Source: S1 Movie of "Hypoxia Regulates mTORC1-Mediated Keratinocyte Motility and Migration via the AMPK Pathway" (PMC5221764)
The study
The authors culture primary keratinocytes from newborn BALB/c mice and the human keratinocyte line HaCaT in normal or low oxygen (2% O2), and test what the mTORC1 and AMPK signalling pathways do in cell movement, with skin wound healing in mind.

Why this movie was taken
It compares the motility of sparsely plated single keratinocytes with and without mTORC1 inhibition. The text points to mouse keratinocytes, but the caption does not name the cell type. Greyscale transmitted-light images with no fluorescent marker. Five panels: top row, N (normoxia), H6+DMSO (solvent control), H6+Rapamycin (mTORC1 inhibitor); bottom row, H6+shNC (non-targeting shRNA), H6+shRaptor (shRNA against Raptor, an essential mTORC1 component). The bottom right space is empty. H is hypoxia; H6 appears to mean 6 h of it. The printed clock runs from 00:00 to 03:00 (h:min), one image every 3 min, 61 frames. Scale bars 50 µm.

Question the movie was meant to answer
Does the movement of single keratinocytes differ between normal and low oxygen, and does inhibiting mTORC1, by drug or by Raptor knockdown, make any difference under low oxygen?

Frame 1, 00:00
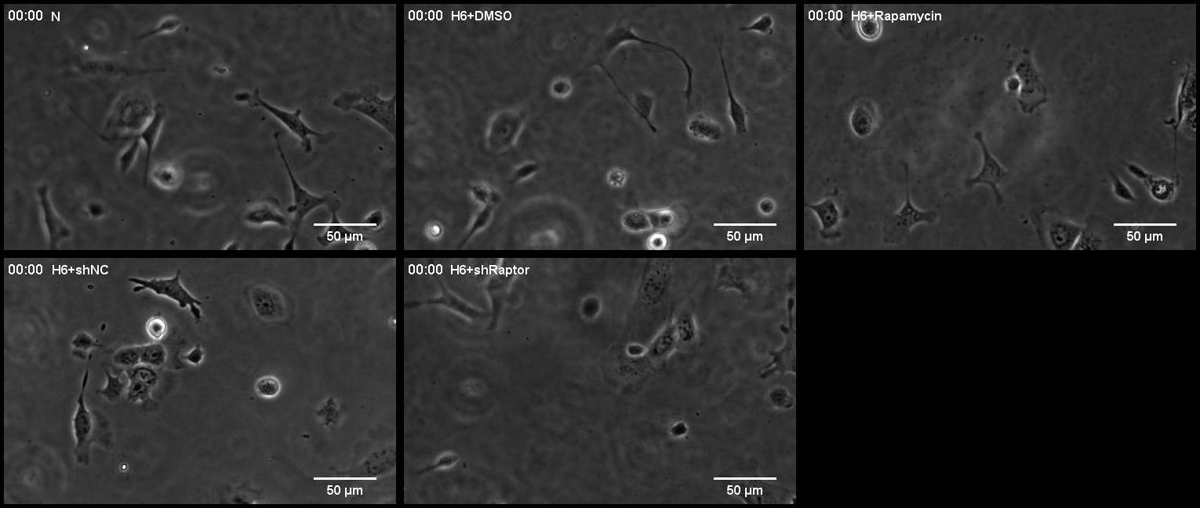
These are skin keratinocytes, probably mouse primary cells, plated sparsely enough that many must move without the neighbours that guide an epidermal sheet. A crawling keratinocyte pushes out a thin lamellipodium by actin polymerisation, grips the matrix through integrins, and uses myosin contraction to bring up its body and release its rear. mTORC1, a growth-controlling kinase complex that needs Raptor, responds to nutrients, energy and oxygen; in many cells low oxygen lowers its activity, through AMPK and through REDD1 (PMC8465282), and whether keratinocytes follow that pattern is part of what is being tested. The experiment asks whether hypoxia changes crawling, and whether blocking mTORC1 with rapamycin or by Raptor knockdown alters that response, as could matter in an oxygen-poor wound.

At the start, every condition holds a mixture of adhesion states. Spindle-shaped cells with long, thin processes, notably in normoxia and DMSO, are polarised, and those processes are probably tails still stuck to the substrate. Flatter cells, such as the one with a broad, faint skirt in shNC, have spread a thin lamella around the nucleus. Rounded cells with bright phase halos are thick and weakly attached: poorly spread, dividing or dying. The cells are not all single: groups touch in normoxia and shNC, and most of the spread cells in shRaptor sit in one contacting patch, where contacts could restrain them whatever the treatment. Shape alone gives no speed, so no treatment effect can be read yet.

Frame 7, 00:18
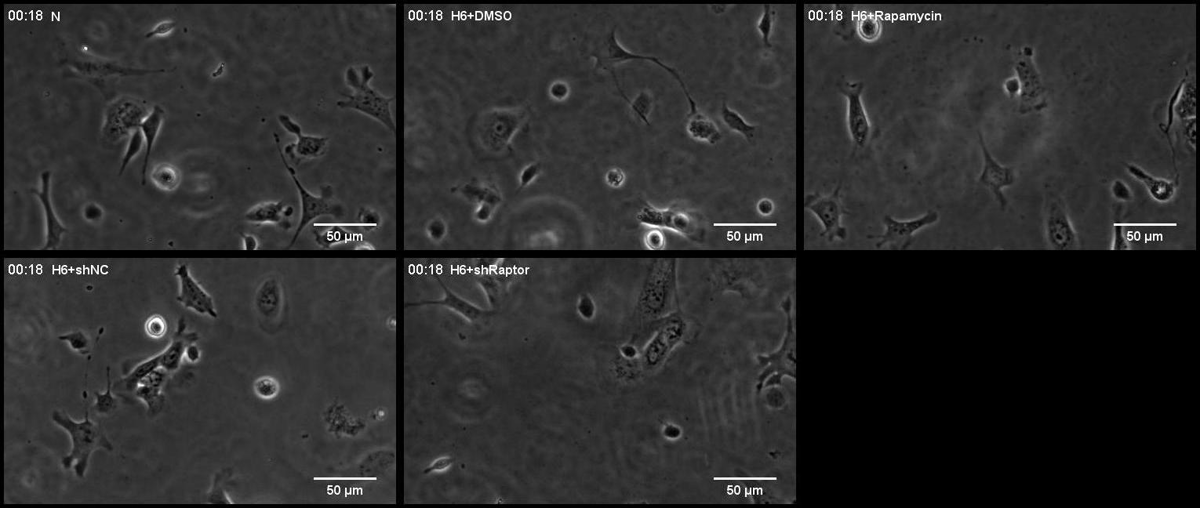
Keratinocytes in several conditions are completing the rear-release step of crawling, which supports the earlier reading of the thin processes as stuck tails. The long spindle in DMSO draws in a process of about 60 µm within 12 minutes and becomes compact; in normoxia an elongated cell shortens and moves up against a neighbour. The upper shNC cell shifts sharply in the first 3 minutes, then slows. Such jumps suggest that myosin tension builds until rear integrin adhesions give way. Another DMSO cell, flat and near the upper edge, keeps its long process instead: the small foot at its end reaches the margin of a separate granular, rounded cell by about 00:18, so matrix and probably that cell now hold it.

The rapamycin-treated cells still remodel: one oval cell stretches into a spindle, and another loses its tail and elongates along a new axis. The machinery for shape change therefore works under the inhibitor. The shNC cluster rearranges into an elongated group, its cells apparently still touching. Most visible shRaptor cells change shape but stay near where they began. Eighteen minutes, few cells and much shape change do not yet establish a difference in speed.

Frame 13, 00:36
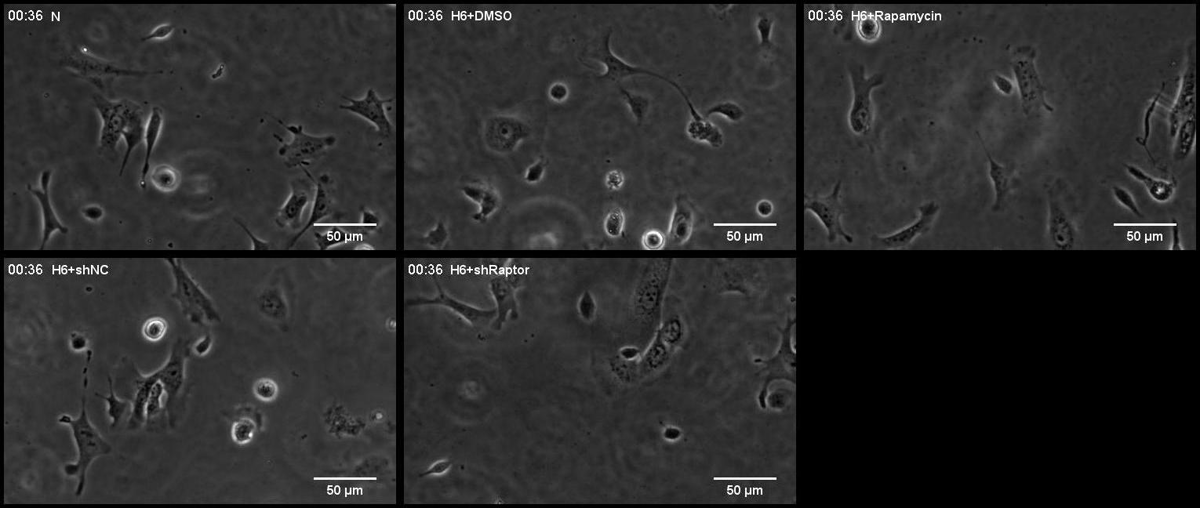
The newly arrived shNC cell completes a crawling cycle under hypoxia, giving the clearest displacement so far. It enters from the field's edge with a broad leading lamella, stretches behind it, then within one 3-minute interval pulls in its rear and rounds up where its front had been. Its front advances first and its body catches up in a jump, consistent with actin-driven protrusion followed by sudden adhesion release. So rounding can be a brief phase of crawling, not only the poor spreading, division or death suggested earlier. Another shNC cell stays tethered by a beaded strand, probably a stretched retraction fibre.

In DMSO, two joined bodies at the lower edge abruptly part, more likely neighbours losing contact than a division, while the long tail persists. In normoxia, several cells reshape and shift. One rapamycin-treated spindle grows a forked, broadened end but gains little ground. Most shRaptor cells also stay put, although one enters from the edge and meets a neighbour, so knockdown does not abolish movement.

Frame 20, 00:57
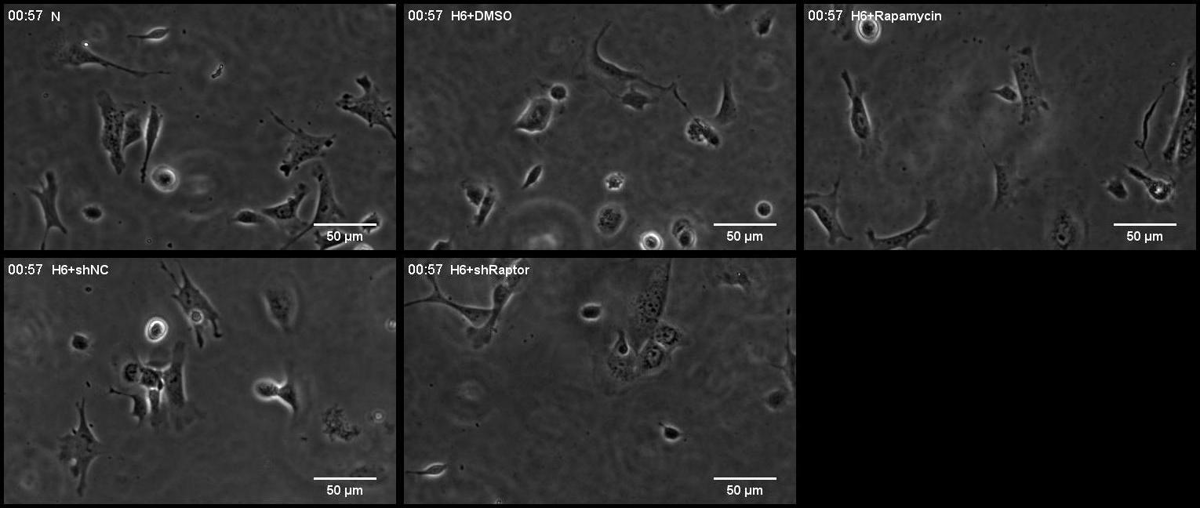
Keratinocytes in both hypoxic control conditions keep crawling, and the shNC cell that rounded up now moves on, strengthening the reading of rounding as a passing phase. It advances roughly 20 µm in 3 minutes to touch a bright, rounded cell, spreads again and then reorients without parting, so contact may be restraining it. The lower shNC cell's beaded strand gives way near 00:54, leaving fragments, as expected when a retraction fibre ruptures.

In DMSO, a flat, broadly spread cell breaks symmetry, elongates and reaches a rounded neighbour, probably by concentrating actin protrusion at one side. The long tail there thins and slackens, suggesting its tension is falling. A normoxic cell enters the field, briefly rounds, then respreads against a neighbour, so the same cycle runs in normal oxygen.

Rapamycin-treated cells mainly remodel in place; the forked spindle loses its fork. Most shRaptor cells also stay put, although one withdraws at the edge. Both inhibited groups appear less displaced, but there are few cells and no tracks.

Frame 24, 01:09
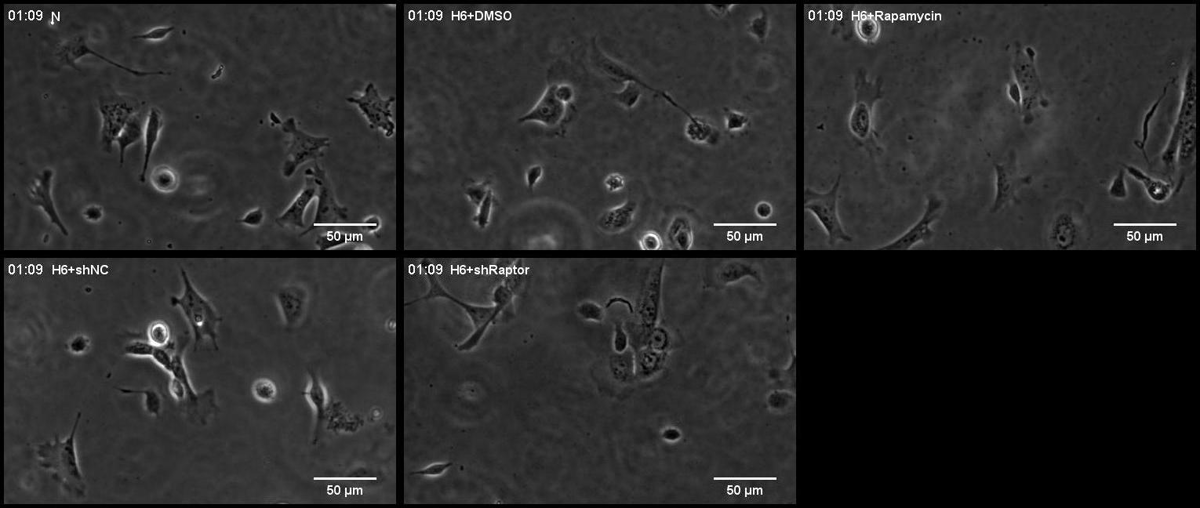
Under hypoxia, the shNC cell that I thought its contact might be restraining now pulls free, so the contact delays it only briefly. It fans out a lamella on the far side and draws the junction with the rounded cell into a thin tether, which is gone by 01:09. It ends roughly 25 µm further on, beside a flat, granular cell, while the rounded cell stays put. Traction from the new front probably overcame the cell-cell adhesion. A tailed cell also separates from the shNC cluster, whose remaining cells string out and meet a bright, round neighbour. Two normoxic neighbours part as well.

In DMSO, a spindle shortens to an oval within 3 minutes and is compact, with stubby projections, by 01:06. The long tail I called slackening straightens by 01:09, so it is probably still anchored and under tension between its own cell and the granular one.

A rapamycin-treated spindle withdraws one process, then spreads a new lamella at that end, while an arched cell shortens from one end. shRaptor cells reshape and narrow, with little net travel. Protrusion and retraction thus persist in both inhibited groups but still seem to yield less displacement.

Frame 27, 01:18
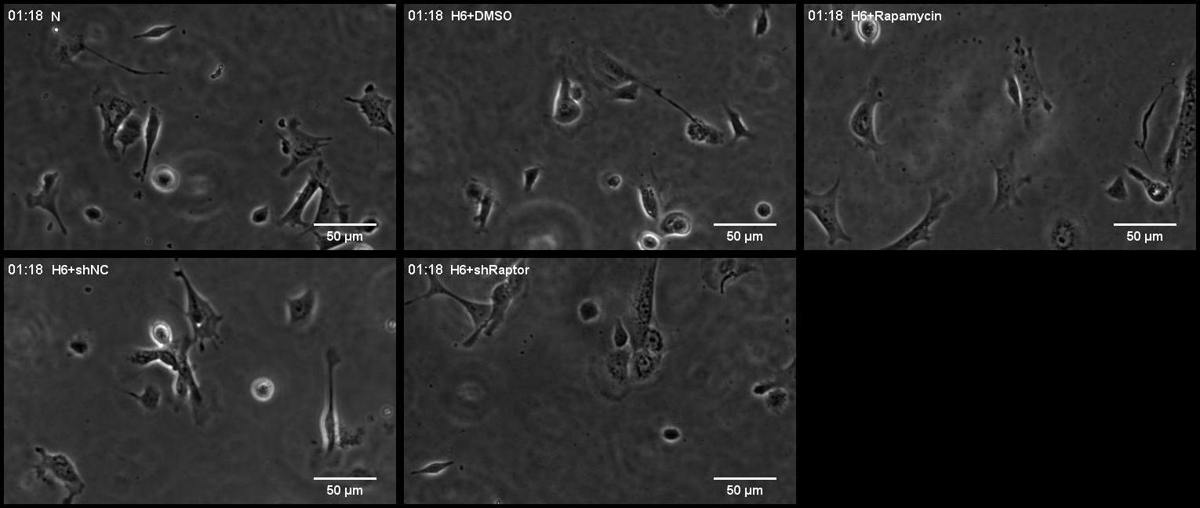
Under hypoxia, the shNC cell that broke free earlier now polarises along one line. It feeds out a long, thin process with a small fanned tip, while its body slides roughly 25 µm the other way. The process is probably partly an anchored trailing tail and partly a second, competing lamella. The granular patch shrinks and shifts along with the body, so my "flat, granular cell" may be loosely held remains of a cell rather than a healthy neighbour. The lower shNC cell draws in its long process between 01:12 and 01:15 and moves away from it, another sudden rear release.

In DMSO, a flat cell jumps about 20 µm in the same 3 minutes, elongating against its neighbours, and a pointed cell withdraws its process. Normoxic cells mostly remodel in place over this interval.

The rapamycin-treated oval cell extends a process and then shortens it again without much travel, as if protrusions do not become stable traction. shRaptor cells barely move. The contrast with both hypoxic controls thus holds, but remains untracked.

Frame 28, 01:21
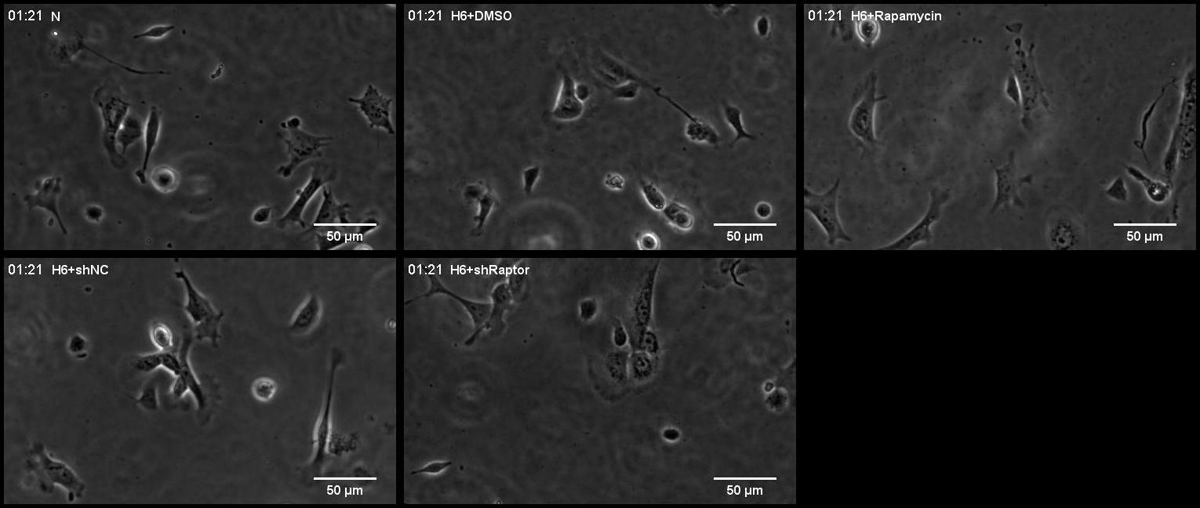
Under hypoxia, the long shNC cell keeps crawling in the direction its body took before. Its leading end gains about 18 µm in 3 minutes, nearing the field's edge, while the fanned tip at the other end shifts only about 4 µm and the process stretches. That favours an anchored tail over my alternative of a second, competing lamella: front traction is probably loading adhesions that have not yet let go. The granular patch follows the body by about 5 µm, as loosely held remains would.

A flat shNC cell nearby draws in its sides and becomes a narrow, oblique spindle, probably by myosin contraction, though its body moves only about 7 µm. In DMSO, the rounded lower cell elongates in line with its neighbour, while the long tail stays taut.

Normoxic cells shift little here. Rapamycin-treated cells adjust their processes and shRaptor cells change shape slightly, both nearly in place, so the earlier contrast neither weakens nor gains much.

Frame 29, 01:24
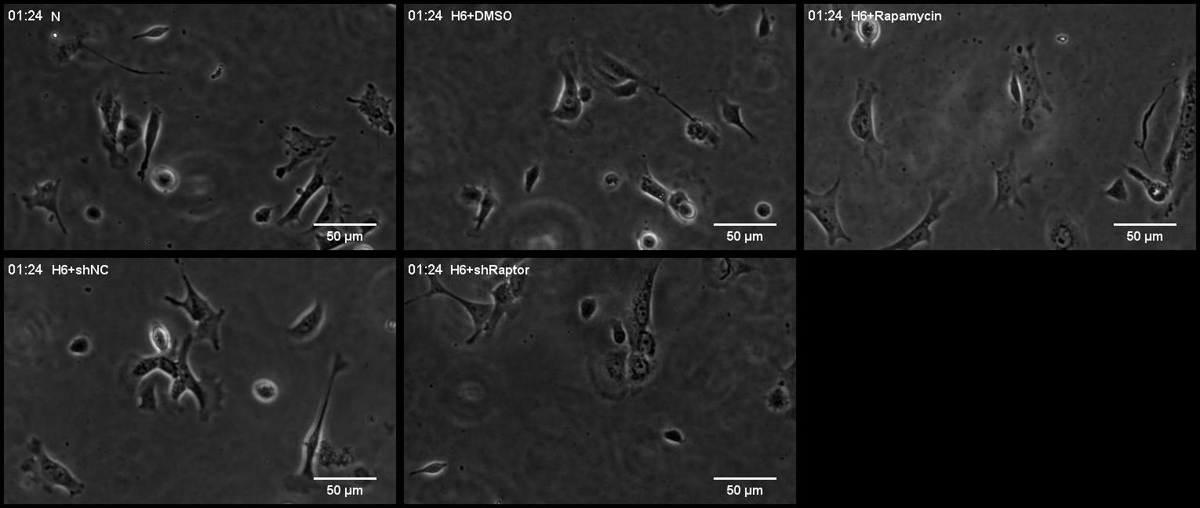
Under hypoxia, the DMSO and shNC cells keep exchanging protrusion for retraction, mostly without the large jumps seen earlier. The lower DMSO pair stays joined, but one cell broadens its free end and puts out a thin process there while its partner becomes more compact, as if the first cell is gaining grip and the second is losing it. The pointed DMSO cell narrows its forked foot to a slender tail, and its taut-tailed neighbour remains anchored.

The long shNC cell shifts its body several micrometres further toward the field's edge, with its far tip still nearly fixed and the granular patch following, which again suits an anchored tail. Above the cluster, another shNC cell spreads a broad lamella toward its neighbours.

A rapamycin-treated cell fans fine protrusions from one end but its body hardly moves. shRaptor and normoxic cells mainly adjust shape. Some rounded cells lose their halos, but a small focus change could explain that, so I would not read it as spreading.

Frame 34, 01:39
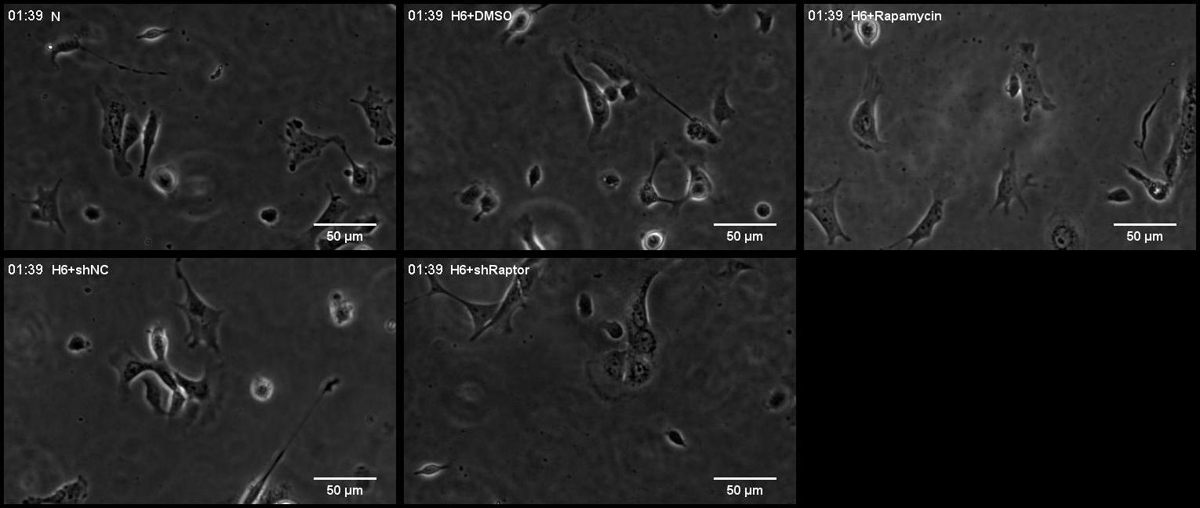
Sudden rear release now drives the clearest normoxic displacement so far. An elongated cell contracts between 01:27 and 01:30, shifting roughly 20 µm, and by 01:36 lies about 35 µm from where it began, rounded and joined by a thin strand to a neighbour. The jump cycle is therefore not specific to hypoxia.

In hypoxic shNC, the long cell's body slides to the field's edge and is leaving it by 01:39. Its far tip collapses from a fan into a compact knob and slips about 17 µm after it while the process thins, supporting an anchored tail whose adhesions are yielding. The oblique spindle barely moves until 01:33, then shortens, rounds up with small blebs and shifts, ending a little over 25 µm away. Blebbing suggests high cortical tension; rear release, entry into mitosis or early death could each explain it.

In DMSO, the lower pair's bodies move apart but stay linked by thin arching processes, and a broad cell narrows into a long spindle. Rapamycin-treated and shRaptor cells mostly extend and retract processes around nearly fixed bodies, so their contrast with the hypoxic controls persists, still untracked.

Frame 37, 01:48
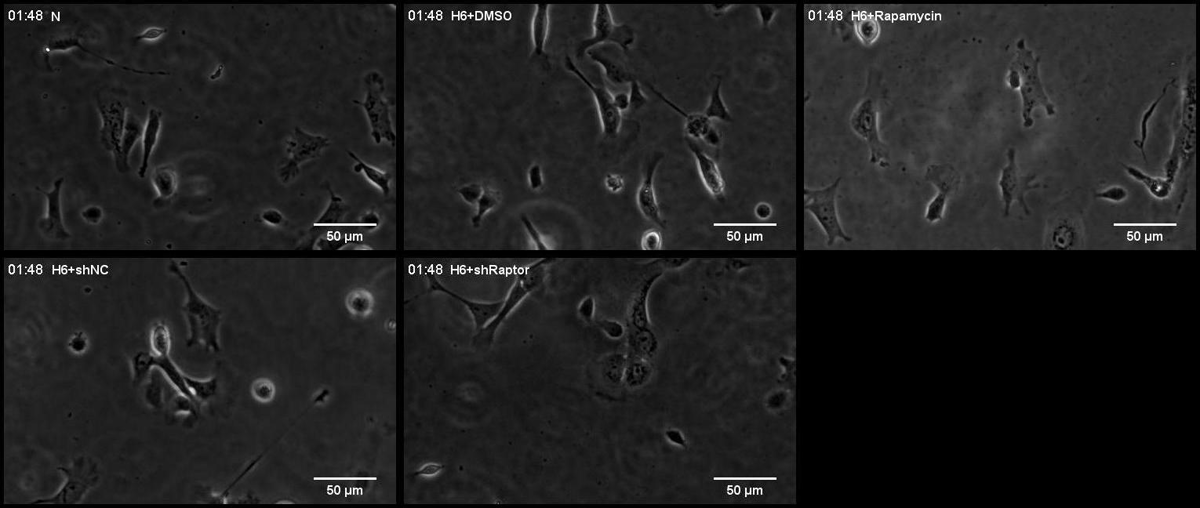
In hypoxic rapamycin, one lower spindle makes that group's clearest forward step so far. Its body barely shifts until 01:45, then within 3 minutes it draws in its rear by 20-30 µm and becomes compact, while the faint lamella already present at its front spreads into a broad fan. The body itself gains only about 11 µm, since most of the change is rear recoil. mTORC1 inhibition has therefore not abolished the coupling of protrusion to rear release, and my idea that protrusions fail to become traction is too general; such steps may just be rarer.

In the DMSO control, the arched links between the lower pair give way by 01:48, and both cells straighten into separate spindles while others enter from the edge. The normoxic neighbours also part: one elongates away, the other spreads a fingered lamella.

In shNC, the anchored tail's knob slips about 12 µm further after its departed body. The blebbing cell shifts roughly 15 µm and stays round, neither dividing nor respreading, so mitosis and early death remain open. shRaptor cells mostly reshape in place, although two small neighbours extend into contact.

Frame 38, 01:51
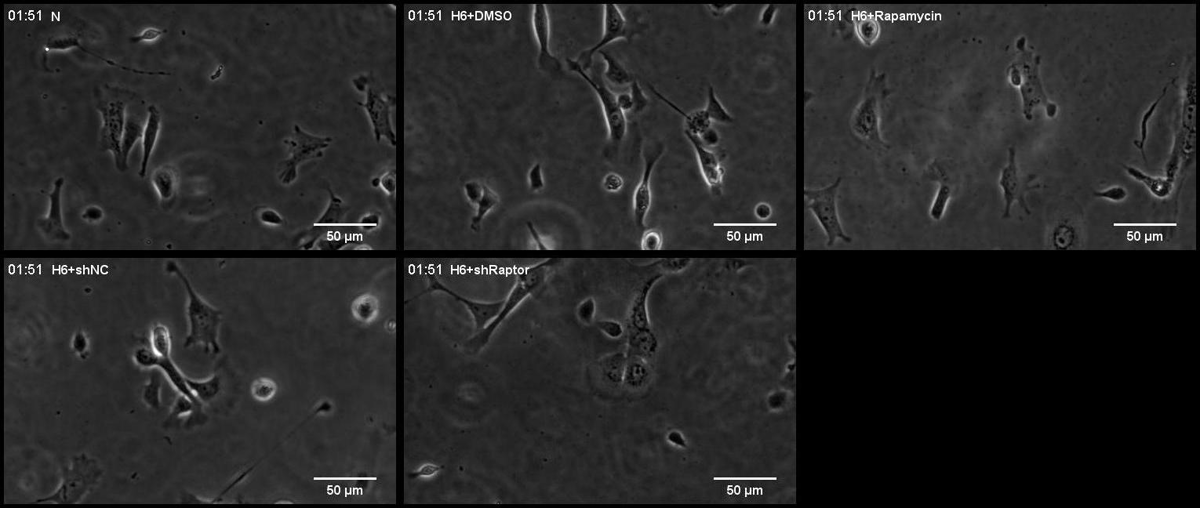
Rapamycin-treated cells release adhesions here without turning that release into much travel. The upper-left cell withdraws its ragged lower process by roughly 12-15 µm in 3 minutes, yet its nucleus stays put while the opposite end becomes ruffled. The spindle that stepped forward by 01:48 does not repeat the step: its fan narrows, its front gains only a few micrometres, and its body thins into a rod with the rear nearly fixed. The large upper cell narrows at its far end, and one lower tip swells into a knob, probably as its grip weakens. Rear detachment therefore works under the inhibitor, while a sustained lamella may be the weaker part, though this is a guess.

In shNC, the anchored tail's knob slips about another 10 µm after its departed body, and cells at the cluster's edge pull in their lamellae. A normoxic spindle rounds up at the field's edge, and a flat neighbour draws its lamella into narrow arms. A DMSO cell shortens against its neighbours. shRaptor cells hardly move.

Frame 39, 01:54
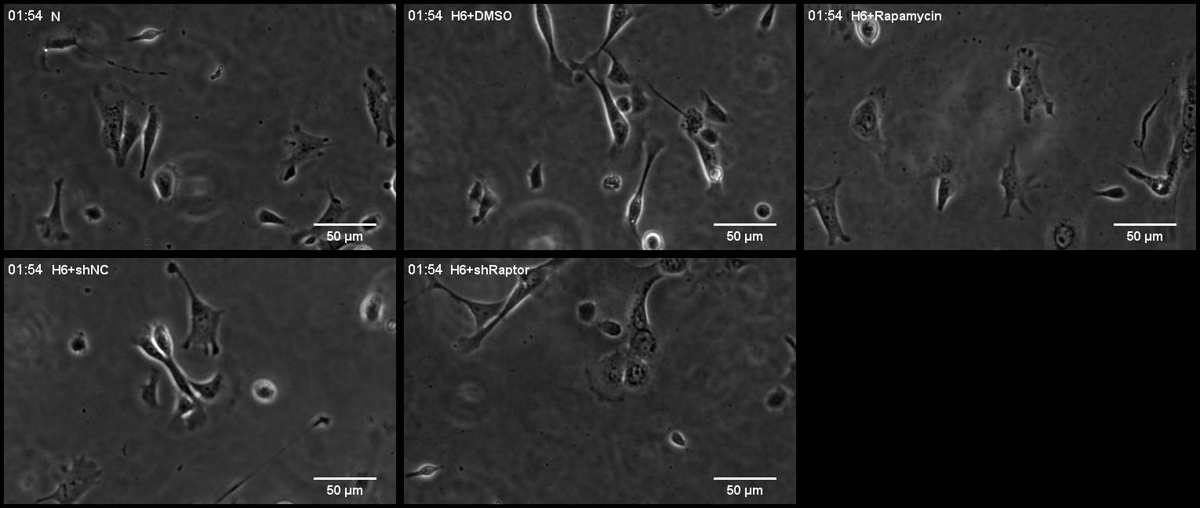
Rapamycin-treated cells renew their protrusions here, which weakens my guess that they fail mainly at sustaining a lamella. The thin rod draws its rear forward by about 6 µm and its body thickens into a wedge, while the fan ahead persists and edges forward a few micrometres. So its earlier step does continue, though slowly. The large upper cell spreads a ruffled lamella at the end that had narrowed, and the knob on its lower tip flattens into an angular foot. That corrects my reading of failing grip: the tip has probably re-adhered. The upper-left cell now loses its ruffled end too and becomes compact, its nucleus only slightly displaced.

In shNC, the cell that rounded up with blebs begins to lengthen into an oval, still undivided, the first sign that it may be regaining its grip. A rounded cluster cell elongates beside its neighbour, and the anchored tail's knob slips roughly another 11 µm as it thins. A DMSO spindle at the lower edge withdraws from view, and another cell pulls in its corners. Normoxic cells narrow their lamellae. The two small shRaptor neighbours shorten toward rounded shapes, with little travel.

